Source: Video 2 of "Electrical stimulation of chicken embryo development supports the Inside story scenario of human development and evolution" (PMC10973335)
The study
The author gives short electric pulses to the heads of living chicken embryos at about day 3 of development and films how the tissue responds, to ask how mechanical tension and tissue texture affect the shape of the early head. At this stage the brain is a row of hollow vesicles separated by valleys where belts of cells lie.

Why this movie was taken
It is a close dorsal view of the head in an electrical stimulation experiment (about stage HH20; pulse 0.1 V, 1 s). Unstained transmitted-light imaging, magnification 10X, one panel, total time 60 min; 75 frames, so roughly 48 s apart if evenly spaced. The dark pointed rods are the paired tungsten electrodes (stated spacing 500 µm). In the first frame, large dashes mark the belt of cells between vesicles, small dashes mark the sagittal (midline) valley, and the eye is labelled. No clock or scale bar; the moment of the pulse is not marked.

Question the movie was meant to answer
Do the brain vesicle, the marked valleys and the head as a whole change shape or position around electrical stimulation, and if so how and when?

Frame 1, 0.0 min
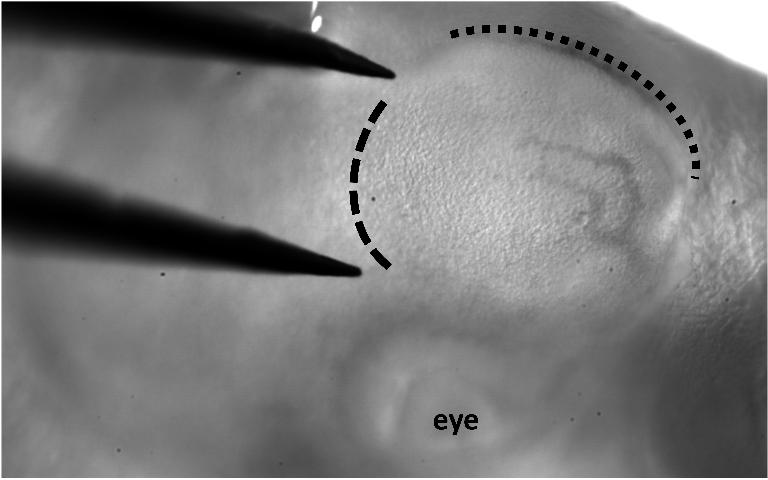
The head of this roughly three-day chick embryo is a set of fluid-filled brain vesicles, each walled by a pseudostratified neuroepithelium under a thin layer of mesenchyme and surface ectoderm. In work on chick brains at similar stages, fluid pressure in the lumen stretches the wall outward, while actomyosin contractility and cell-cell adhesion resist it. The valleys between vesicles are probably stiffer belts of aligned cells that act like hoops, letting the wall bulge on either side.

Here one vesicle stands as a smooth, rounded dome, bounded at one end by the intervesicle belt (large dashes) and along its medial side by the sagittal valley (small dashes), with the eye cup lateral to it. Its surface has a fine, pebbled grain, probably the outlines of surface cells, and the faint dark looping lines within it may be small vessels or folds of the underlying wall.

The electrode tips sit near the two ends of the belt, so a pulse should pass current through or close to it. The experiment asks whether stimulated cells contract and thereby pull the valleys and reshape the vesicle. The vesicle looks intact and expanded, without obvious puckering at the tips, but a single frame cannot show its tension or whether the pulse has been given; this shape is the reference.

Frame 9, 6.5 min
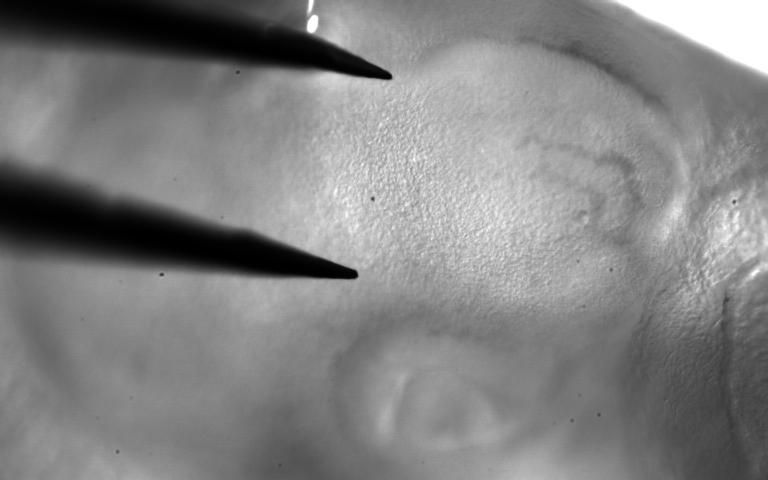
The vesicle has hardly moved or changed shape, and the head seems mainly to shift slightly in height. The annotated view is held still until about 4 min, so everything seen here happens in the last two minutes or so. In that time surface cells over the vesicle stay within about 5 µm of their places, with no consistent direction, while the eye shifts by about 8 µm. Tissue beyond the vesicle's far end moves further, bringing a folded edge into view, so the movement is not one uniform slide.

At the intervesicle belt, the pebbled grain becomes crisper between 4.9 and 5.7 min and now spreads past the former dashed line, between the tips, while the grain over the crown softens. Surface cells at the belt may have contracted and roughened the sheet, or the belt may simply have risen into focus; the opposite change over the crown favours the second. The sagittal valley shows as a dark crease, but the dashes covered much of it before, so deepening is uncertain.

Both tips also move by about 8 µm. Without a marked pulse, none of this can be called a response to stimulation.

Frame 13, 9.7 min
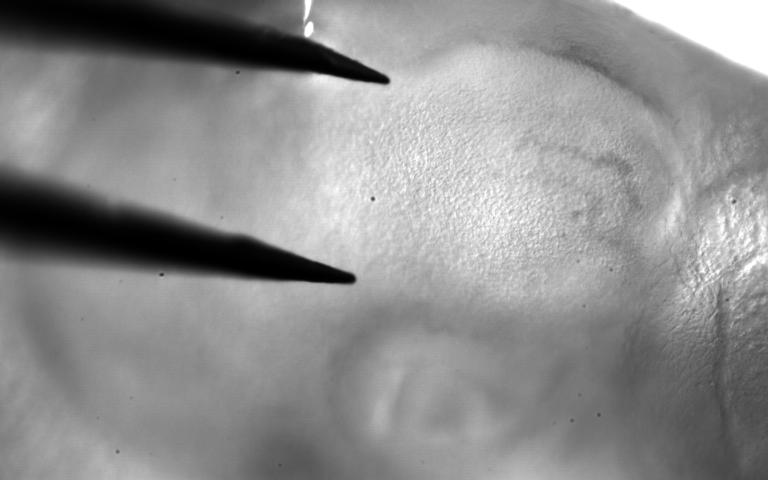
The vesicle keeps its shape through most of this interval, then the head seems to shift in depth relative to the focal plane. The change is slight by 8.9 min and clear in the final 48 s step. The surface cells of the belt between the tips lose their crisp grain while those over the vesicle's crown gain it, and the eye and the looping lines inside the vesicle soften. Higher tissue coming into focus as lower tissue leaves it suggests that the head sank or tilted, or that the focus was raised.

This weakens my earlier suggestion that belt cells had contracted and roughened: texture that fades this readily is more likely a matter of height. Surface cells on the vesicle move only about 3–7 µm toward the electrodes, whereas the eye shifts about 13 µm toward the belt and midline, and the tissue beyond the vesicle's far end shows another fold.

Both tips also move together, by about 10 µm toward the eye. A pulse-driven contraction could lower the belt, but electrode adjustment or whole-head settling would explain this equally well, and the belt does not pucker visibly.

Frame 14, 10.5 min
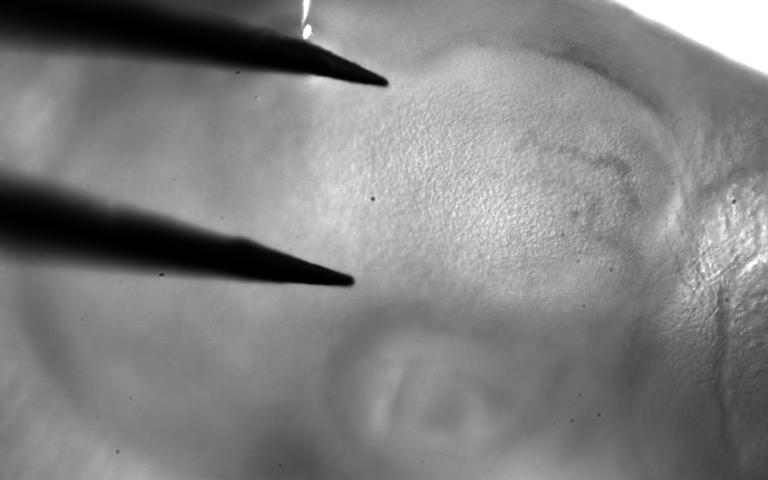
The vesicle holds its shape over this step, and the only sign of movement is a small continuation of the settling or tilting described before. Surface cells at the edge of the vesicle nearest the belt lose a little more of their crisp grain, while those over the crown stay sharp. The belt side is therefore probably still moving out of the focal plane, more slowly than in the previous step.

Both electrode tips shift together by about 5 µm, slightly toward the eye side and back from the vesicle, with their spacing unchanged. The vesicle's rim does not follow them by the same amount, so the electrodes are probably drifting or being adjusted, although tissue under them could also carry them slightly. If belt cells were contracting strongly between the tips, I would expect puckering or a rim drawn toward the belt, and neither is visible. A small rise in tension without a shape change would go undetected here.

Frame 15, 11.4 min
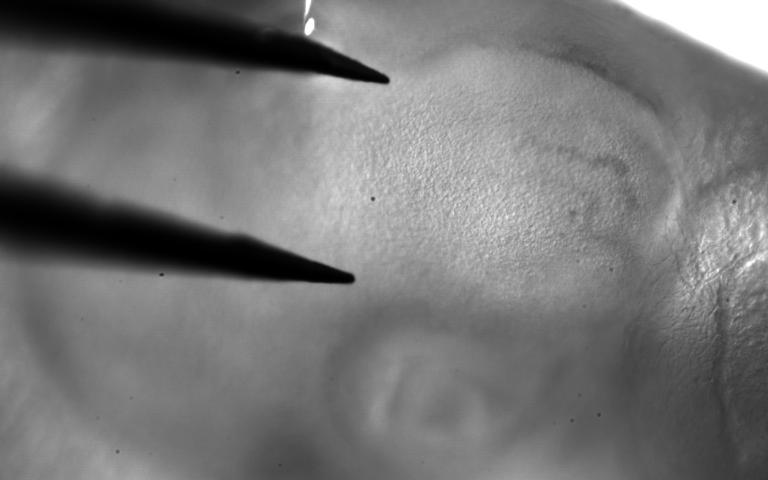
The head appears to rise or tilt back slightly at its belt side, partly reversing the last step, while the vesicle keeps its rounded shape. Surface cells along the belt-side edge of the vesicle regain some crisp grain, which again spreads toward the gap between the tips. The cells over the crown stay sharp, and the vesicle's far rim and the eye barely move. My suggestion at 10.5 min that the belt side was still steadily sinking now looks wrong; a small back-and-forth change in height fits better.

Both electrode tips also move back by about 6 µm, away from the eye, with their spacing unchanged. Drifting electrodes may be pressing on and releasing the soft surface, or the whole embryo may be moving with them. The sagittal crease looks slightly sharper, but that could be focus as well. A brief contraction and relaxation of belt cells remains possible, though no puckering or narrowing supports it.

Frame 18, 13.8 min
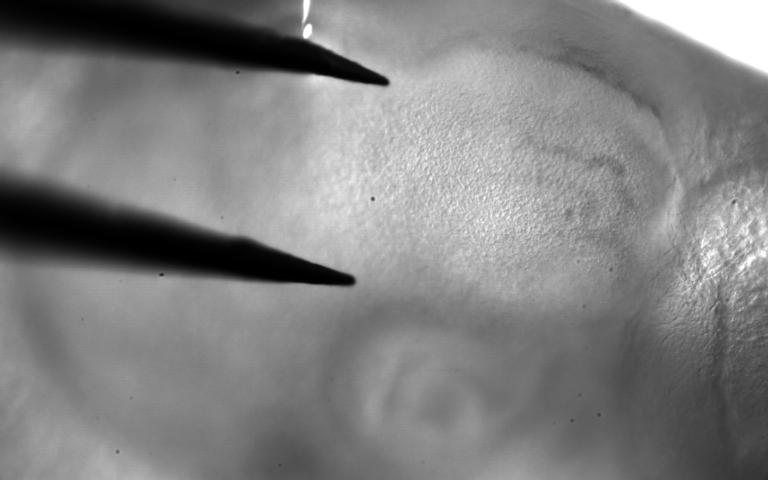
The head has begun a slow drift toward the electrodes, while the tissue beyond the vesicle's far end flickers in and out of focus. Surface cells near the belt have moved about 6 µm in this interval, those at the far end about 10 µm and the eye about 14 µm. The vesicle stays domed, but its far cells gain on its near ones and its lateral cells edge toward the midline: since 4.9 min the surface has closed up by roughly 4% along the vesicle and 6% across it. This is small, yet it runs in both directions, which a simple tilt would not readily give.

The folded tissue beyond the far end withdraws and blurs by 12.2 min, then returns close to its earlier position over the next two frames. The vesicle pauses briefly but does not follow it back and forth, so this is a focus change or a movement of that tissue, not rocking of the vesicle. By this stage the chick heart is beating, and a heartbeat sampled every 48 s could contribute.

The crease at the far end of the sagittal valley looks slightly clearer. No pucker appears at the belt, so sharp local contraction is unsupported, but mild shortening is possible.

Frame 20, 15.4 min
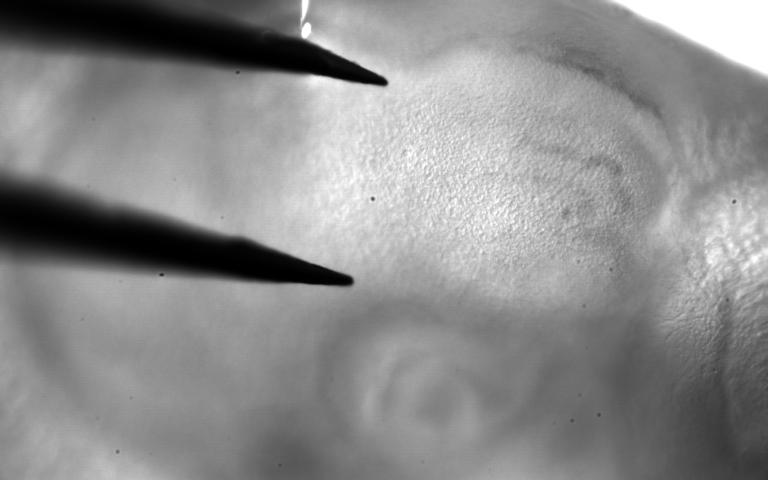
The vesicle creeps on toward the electrodes without reversing, although the tissue beyond it blurs again. Its surface cells move about 5 µm near the belt and 7 µm at the far end, and the eye about 8 µm, at much the same rate as before. The dome stays rounded while its surface continues to close up very slightly, by about 1% in each direction.

In the last 48 s the folded tissue beyond the vesicle's far end blurs and draws back from it, much as it did around 12.2 min, and the adjoining rim softens. Surface cells toward the belt regain a little grain and the looping lines inside the vesicle become clearer, so the focal plane has probably shifted relative to the head. Because the vesicle's cells keep moving the same way through this change, it does not show the whole head rocking back. The folded tissue may move on its own, perhaps with the heartbeat, or it may simply lie at a height where a small focus change blurs it.

The tips shift by only about 5 µm. The belt shows no puckering, and the softer sagittal crease probably reflects focus, not a shallower valley.

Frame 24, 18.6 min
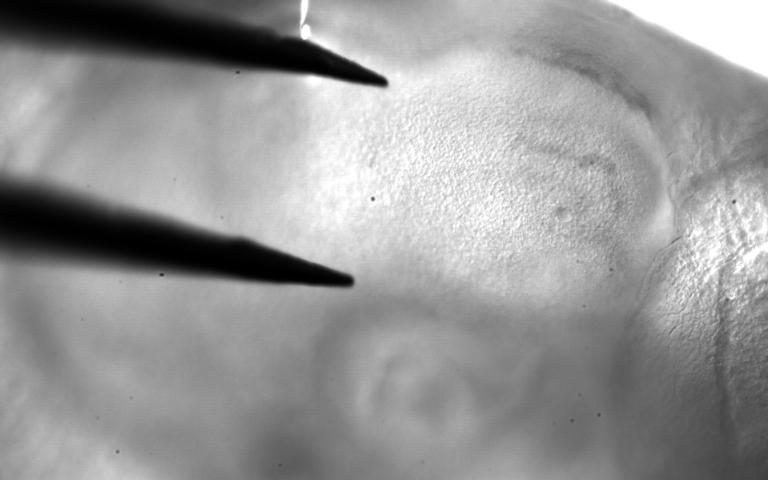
The whole head moves toward the electrodes, and the vesicle's surface keeps closing up as it goes. Over these four steps surface cells near the belt move about 13 µm and those over the crown and far end about 16 µm, evenly from step to step; the eye moves about 16 µm as well. Beyond the vesicle, the neighbouring folded tissue returns from 16.2 min and closes against the rim, leaving a sharp cleft.

The tips stay almost still, so the tissue is moving past them, which makes electrode drift a weak explanation. A steady advance over several frames also looks unlike heartbeat jitter.

The dome stays rounded in outline, but since 4.9 min its surface has shortened by about 7% along the vesicle and 10% across, and by about 11% in both directions nearer the belt. The medial crease and the lateral flank are approaching each other. Tilt foreshortens a nearly flat patch in only one direction, so mild real shrinkage of the surface is the better reading. Contraction of the belt and wall would do this, but so would a fall in fluid pressure inside the vesicle, and no pucker marks a local source.

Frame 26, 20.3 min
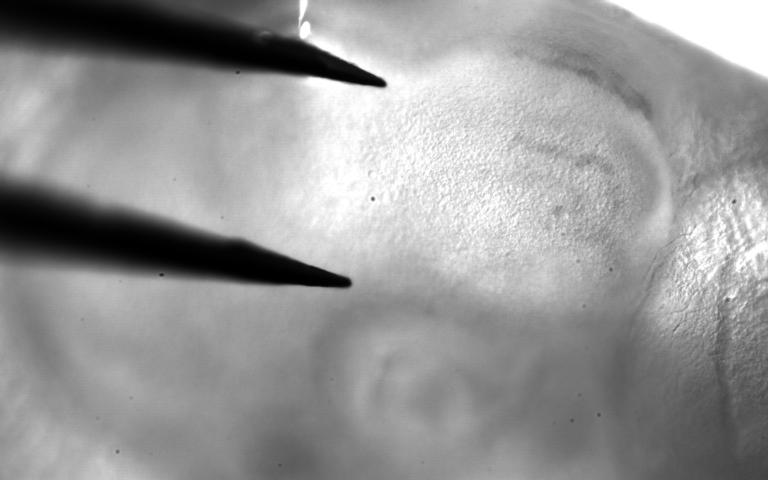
The vesicle keeps drifting toward the electrodes at an unchanged rate. Its surface cells move about 5 µm near the belt and 7–8 µm over the crown and far end in two steps, the eye about 7 µm, and the neighbouring tissue stays close against the rim. Nothing here marks a pause or a reversal: the movement is simply too small to be obvious over two frames.

Surface cells nearest the belt show slightly less grain than before, largely because glare washes that area out, so texture gives no evidence of the belt rising, roughening or contracting. The spacing between tracked patches continues to close by about 1% in each direction, bringing the total near the belt to about 12% since 4.9 min. That slow, even shortening fits either mild contraction of the wall or a gradual loss of internal pressure.

Both tips shift together by about 8 µm in the final step, back from the vesicle and slightly toward the eye, with their spacing unchanged. The surface cells do not jump with them, so this is more likely electrode drift than belt cells pulling on them. The belt shows no pucker.

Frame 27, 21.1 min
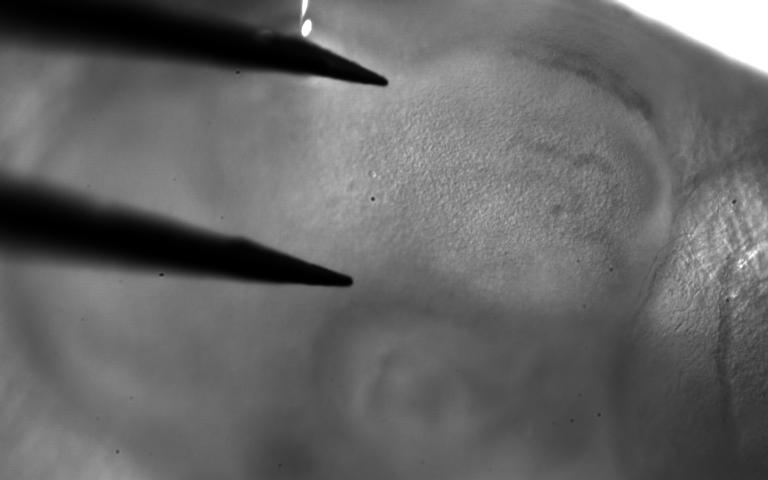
The vesicle keeps its rounded shape, and nothing in this step points to a sudden tissue response. The whole head darkens at once, including the eye and the tissue between the tips, while its outlines stay put. That is a change of lamp or exposure, not cells becoming denser or contracting.

Surface cells toward the belt now show their grain a little further between the tips. This gain mostly reflects the loss of the glare that washed out the belt before, so it is weak evidence for cells roughening or shortening there. Across the vesicle, surface cells advance about 3–4 µm toward the electrodes, no faster than in the previous steps, so the slow drift runs through the lighting change undisturbed.

Both tips move back by about 5 µm toward the vesicle, undoing much of their last shift, and the surface again does not follow. The lighting change may mean that the setup was handled, but it cannot be taken as marking the pulse.

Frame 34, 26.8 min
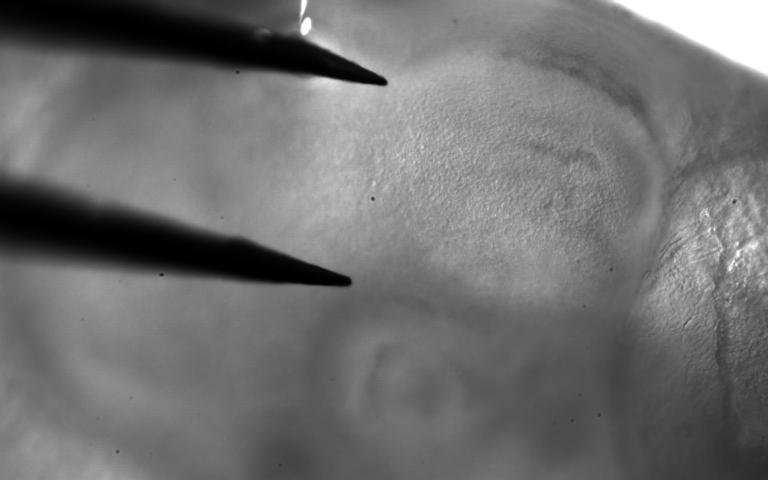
The vesicle and head drift steadily toward the electrodes while the vesicle's surface goes on shrinking. Its surface cells move about 4–5 µm in every 48 s step, totalling roughly 24 µm near the belt and 31 µm at the far end, and the eye follows by about 18 µm. The last step is no larger than the others, so this is continuous creep. The neighbouring tissue keeps close to the rim with its wrinkles prominent, and the tips end almost where they started, so the tissue moves past them.

Since 4.9 min the tracked surface has shortened by about 10% along the vesicle and 15% across, and by nearly 20% in both directions in its belt half. Shortening in two directions is more than a tilting of one nearly flat patch can give, so the belt-side surface is probably really contracting or slackening inward. The outline still looks domed because the whole surface closes up smoothly, without puckering.

Contraction of aligned belt cells would fit a shrinkage strongest near the belt. A falling pressure in the lumen would also let the wall shrink. The eye's movement shows that the whole head turns or slides as well.

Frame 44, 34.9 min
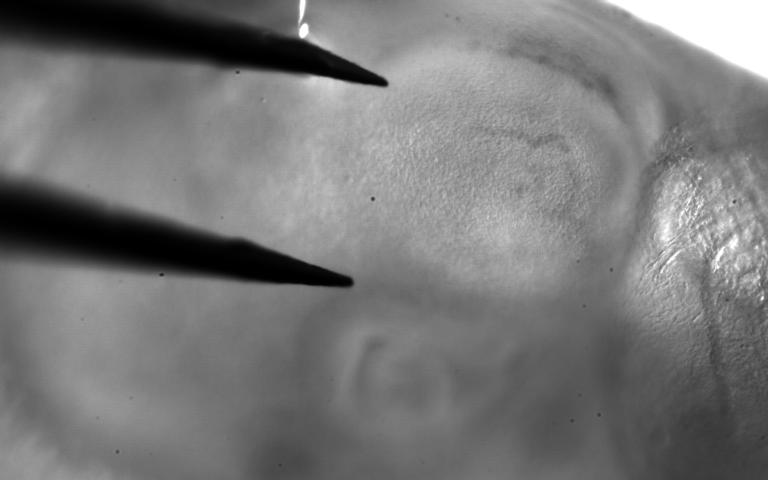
The whole vesicle now travels toward the electrodes and the midline side at increasing speed, from about 5 µm per step at first to about 12 µm near 34 min. Surface cells near the belt move about 70 µm in this interval and those at the far end about 80 µm, while the tips barely move. The neighbouring tissue follows only part of the way, and a pale lobe beside the crease and rough tissue in the cleft come into view.

The eye shifts the same way but only about 30 µm, so the head is not simply sliding. It is probably rotating, carrying the higher crown further than the lower eye and rolling that lobe into sight. The movement goes toward the belt, so if this is the front vesicle beside the eye, it is a backward rotation, the opposite of forward head flexion.

The belt-side surface shortens by a further 5–7% in each direction, more slowly relative to the movement than before, so most of the travel is now carriage by the turning head. Contraction of the belt could pull the head back in this way, as could falling pressure or slow relaxation. No puckering appears.

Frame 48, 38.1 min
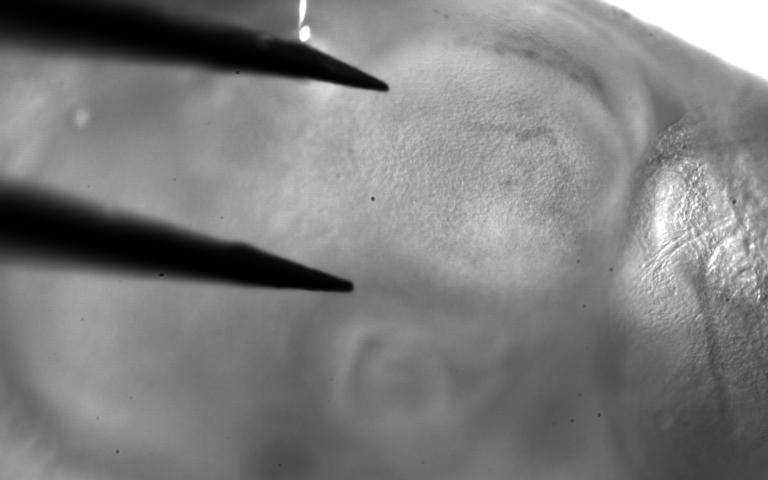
The vesicle keeps moving toward the electrodes and the midline as part of a turning head. Surface cells near the belt move about 26 µm and those at the far end about 31 µm, in four steps of similar size; the far end of the sagittal crease moves about 35 µm. The eye follows by about 10 µm and the wrinkled neighbour beyond the cleft by a similar amount. The vesicle is therefore turning or sliding relative to both, which fits head rotation better than whole-head translation.

The surface cells near the tips are informative: they travel nearly as far as the far end, so the vesicle is mostly carried whole. The belt-side surface shortens by only about 2% in each direction here, so the earlier shrinkage is slowing while the rotation continues. The tips themselves shift about 12 µm toward the eye in the last step, against the tissue's midline drift, so they are not simply dragging it.

A wall that shortened first and then holds its tension could pull the head round in this order, but falling pressure or relaxation could give the same sequence. No pucker appears at the belt.

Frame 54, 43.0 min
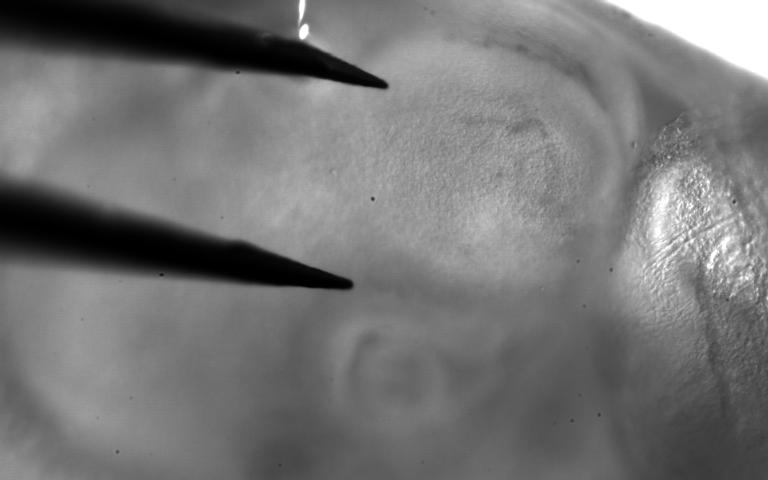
The vesicle's drift toward the electrodes and midline slows over these five minutes, to about 5 µm per step. Surface cells near the belt still advance about 27 µm and those at the far end about 30 µm, in uneven steps, while the eye moves about 8 µm. The neighbouring wrinkled tissue barely follows, so the cleft beside it widens slightly, most visibly near the midline. The vesicle and its neighbour are no longer moving as one piece: the turning head is starting to draw its far end away.

Surface grain over the vesicle and toward the tips softens while the looping lines stay clear or sharpen a little. The surface has probably moved out of the focal plane, bringing deeper wall or vessels into focus. The belt-side cells can still be followed, and they shorten by only 1–2%. Carriage by the rotating head therefore explains nearly all of this movement, and the cleft does not need a fresh shortening of the vesicle.

The tips only jitter by about 5 µm, and no pucker appears. A rotation that is losing speed would fit, whether it was driven by contraction, by lower pressure or by passive relaxation.

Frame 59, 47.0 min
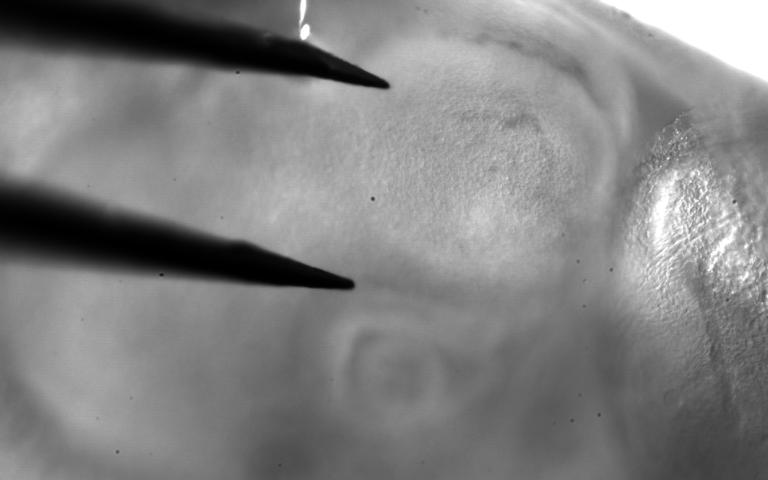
The vesicle's drift toward the electrodes and midline slows a little more but does not stop, and the dome remains rounded. Surface cells near the belt move about 17 µm and those at the far end about 19 µm over five steps, nearly 4 µm per step, and the eye moves about 7 µm. The neighbouring tissue has stopped following and its near edge begins to back away, so the cleft goes on opening by roughly 15–20 µm. The two tissues are still separating, slowly.

The tracked surface keeps its spacing almost unchanged, within about 1%. The vesicle is therefore being carried by the turning head without appreciable further shrinkage, and the opening cleft is not evidence of continuing contraction. Surface grain near the belt stays soft, so the surface has not come back toward the focal plane.

The tips again only jitter by about 5 µm. Rotation running down fits this slowing. A contraction that has reached its limit and is held at steady tension could look the same, and so could a vesicle that has settled at a lower internal pressure; the belt shows no pucker.

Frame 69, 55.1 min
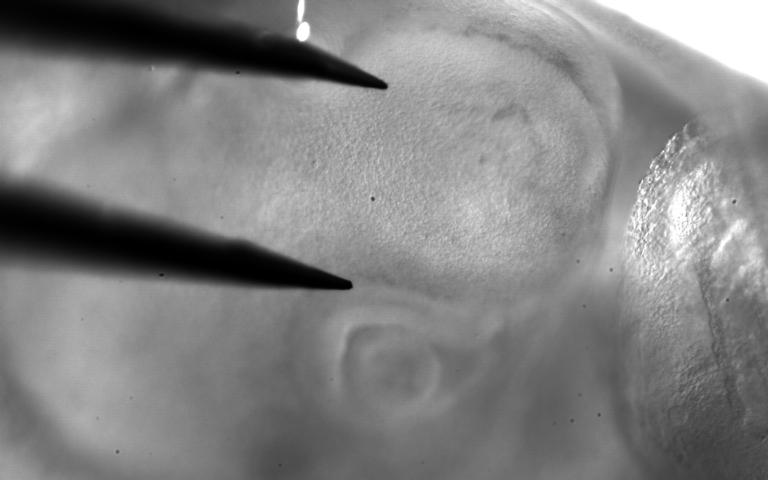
The vesicle drifts on toward the electrodes and midline at about 3 µm per step, and now parts clearly from the neighbouring tissue beyond its far end. Surface cells near the belt and at the far end both move about 30 µm, and the eye about 16 µm. The neighbour meanwhile backs away by about 15–25 µm, more at its near edge, so both sides contribute to the cleft. It opens throughout the interval and is most obvious after about 52.7 min.

Between 50.3 and 51.1 min, the eye outline, vesicle rim and neighbour's edge sharpen together as the neighbour's crown loses its oblique ridges. The head has probably risen, or the focus dropped, so the lost ridges need not mean smoothing by stretch. The cleft's later widening occurs with focus fairly steady, and is better evidence of real relative movement.

Surface grain now reaches well between the tips and shows no pucker. Its spacing is almost unchanged over this interval, which argues against both sharp local contraction and broad further shortening. A head still turning backward, away from the tissue in front of it, would open the cleft in this way; the neighbour may also be settling or moving by itself.

